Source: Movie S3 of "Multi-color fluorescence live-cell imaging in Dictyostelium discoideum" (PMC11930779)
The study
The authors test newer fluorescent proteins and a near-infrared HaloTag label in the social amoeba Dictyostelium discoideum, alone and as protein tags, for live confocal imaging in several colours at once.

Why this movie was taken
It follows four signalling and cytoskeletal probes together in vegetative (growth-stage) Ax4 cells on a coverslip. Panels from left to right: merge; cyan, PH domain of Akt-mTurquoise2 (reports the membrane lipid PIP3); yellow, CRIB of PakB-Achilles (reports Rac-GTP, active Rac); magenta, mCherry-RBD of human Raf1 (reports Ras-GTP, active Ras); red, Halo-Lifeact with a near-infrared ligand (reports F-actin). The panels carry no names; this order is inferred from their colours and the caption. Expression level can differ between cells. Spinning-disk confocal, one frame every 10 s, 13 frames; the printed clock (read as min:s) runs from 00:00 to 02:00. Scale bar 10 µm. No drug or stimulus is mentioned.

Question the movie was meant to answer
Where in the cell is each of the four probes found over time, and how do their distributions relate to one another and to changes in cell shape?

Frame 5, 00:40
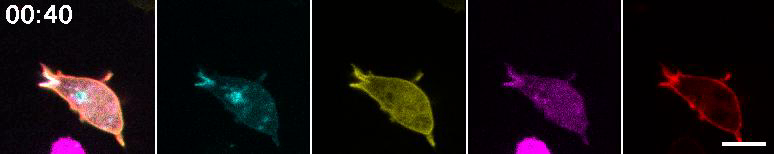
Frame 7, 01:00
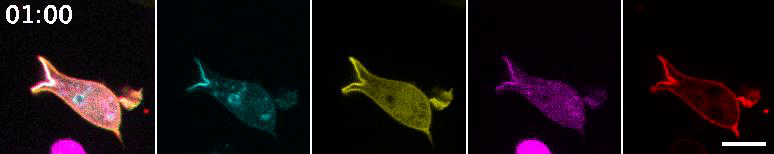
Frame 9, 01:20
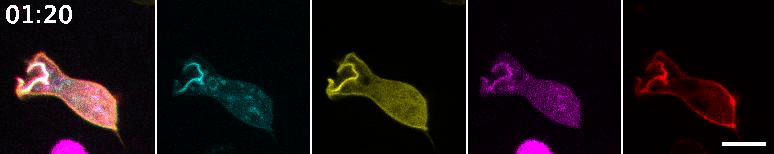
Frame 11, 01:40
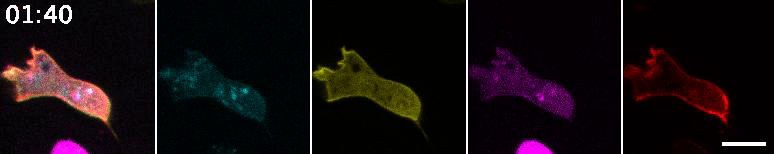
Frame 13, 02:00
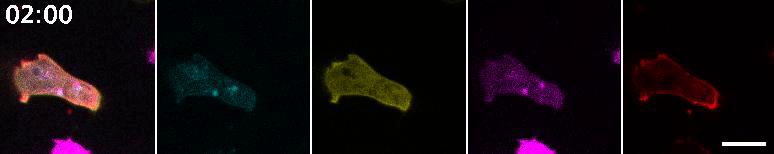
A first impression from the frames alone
A vacuole parked for a minute abruptly moves about 10 µm to the front once its PH coat has faded. Seen: the CRIB-excluding vacuole stays within about 1–2 µm of one place from 00:00 to 01:00. It then moves roughly 4 µm by 01:10 and about 10 µm in total by 01:40 (my estimates from the scale bar), while the rear of the cell moves only 1–2 µm. It passes the cup base and ends in one front lobe. Inference: this is more than carriage with the whole cell. Rear contraction could drive a forward cytoplasmic stream, a microtubule motor could be engaged as the vacuole matures, or retracting cup walls could open space. Start of movement, weak coat and rear Lifeact build-up fall within about 20 s, so a switch from held to mobile when the lipid coat goes is possible. Identity is assumed from continuity; frames are 10 s apart.

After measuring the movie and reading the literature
Cytoplasm surging forward may carry a vacuole along
In one crawling amoeba, a single vacuole that had stayed in mid-cell for a minute moved about 10 µm into the front, a distance that roughly matches the cytoplasm shifting forward at the same time, and its lipid coat had been fading well before it moved.

The test that matters most, whether nearby organelles move at the vacuole's speed, could not be completed: local matching gave scattered vectors. What follows concerns one vacuole in one cell.

The vacuole, about 2 µm wide, excludes the Rac probe and begins with a strong PH coat, as a recent macropinosome would (identity inferred). The first reader saw it parked for a minute, then moving about 10 µm to the front once its coat had faded, perhaps through a switch from held to mobile.

The path is real: 1.7 µm net in the first minute, then 10.5 µm in 40 s, starting with a 4.3 µm step. Void and PH ring coincide in frames 7 and 8 and faintly in 9, so it is probably one object.

Two details need correction. The coat declines throughout the parked minute, from 5.4 to 2.5 times cytosol, and a ring remains when movement starts. And the rear advances 3.4-3.8 µm and the centroid 6-7 µm meanwhile.

If cytoplasm carries the vacuole, the share of the cell ahead of it should stay constant. Section area ahead of its old position rises from 71 to 138 µm² while area behind falls from 86 to 47. A constant-share line advances 9.7 µm from frame 4, the vacuole 10.4. Rear F-actin rises over the same period. Transfer of cytoplasm is therefore seen; contraction as its cause is inferred.

Several results go against pure flow. From frame 7 the line moves 7.6 µm and the vacuole 10.6, so about a quarter is unexplained on this axis (about 70-110% explained over other axes and masks). The first step exceeds the flow estimate two- to threefold or more. Step correlation is 0.31-0.64. Two late spots moved about 3.2 and 0.8 µm in the same interval, so velocity was not uniform then. One plane cannot separate faster mid-channel flow or depth changes from a short motor run, whose reported speeds allow it.

A coat-loss switch has weak support. The largest fractional coat drop does coincide with the first step, but half was lost without movement, and one of two late PH-positive spots took a step of about 3 µm (identity assumed). One vacuole cannot establish timing.

Coat turnover on inward-moving macropinosomes and cytoplasm flowing into protrusions are known. The accessible source paper does not report this track; Fig. S4 was not provided. I regard it as probably ordinary carriage with an unexplained residue.

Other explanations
1. Microtubule motor for part of the motion, especially frame 7→8 (about 20%). For: that step exceeds plane-mean flow; the vacuole gains on the cytoplasm. 0.43 µm/s lies below reported organelle speeds of 1.4-2.8 µm/s, so it is possible with pauses. Against: later steps resemble cytoplasm transfer. No tubulin marker or nocodazole: untested.
2. Release switch: coat loss frees a held vacuole (about 7%). For: largest fractional coat drop (2.5→1.45) falls in the first moving interval. Against: the coat fell throughout the parked phase and a ring is still visible while moving; 1 of 2 late PH-positive spots also took a step of about 3 µm while bright (spot identity between frames assumed). Alignment over many vacuoles is the needed test; n=1 here.
3. Different vacuole at frame 8, or a change of focal plane (about 8%). For: 4.3 µm jump and void contrast 0.40→0.19. Against: no void remains at the old site; void and PH ring coincide in frames 7 and 8 and, faintly, 9.
4. Retracting cup walls open space at the front: compatible with flow, not separable here.

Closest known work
Nearest: PMC8980073 (opened): early Dictyostelium macropinosomes pass from PIP3 to PI(3,4)P2 to PI3P and move further into the cell. Same: coat turnover with movement. Differs: here the move is toward the front and compared with cytoplasm transfer. What is left as new is only this one track.
PMC6391022 (opened): cytoplasm flows into blebs of zebrafish germ cells as distant regions retract. Same physical principle; other cell, no vacuole tracked in the passages read.
PMC7614961 (opened): released macropinosomes lose PIP3 and F-actin rapidly; later motion not treated in the passages read.
PMC10806400 (opened): IqgC leaves after closure, endosomes move centripetally; direction differs.
PMC7140473 (opened): microtubule-based organelle motion at 1.4-2.8 µm/s; the motor rival.
PMC10309190, PMC13143211, PMC9179490 (passages opened): nothing found linking coat loss to onset of motion. PMC4801864 and PMC4598863: search results only.

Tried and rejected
Patch matching for a local flow field: followed the vacuole in most yellow frame pairs but gave scattered vectors elsewhere, so the shared-velocity test is unresolved, not negative. A first flow script and a first Lifeact script stopped on errors (a check printed one axis before stopping, used here); repeated in checks. Nucleus as identity of the void: judged unlikely because the void carries a strong PH ring; no nuclear marker in this movie. Stage drift: rejected because the bright neighbour at the bottom stays in place while the vacuole moves.

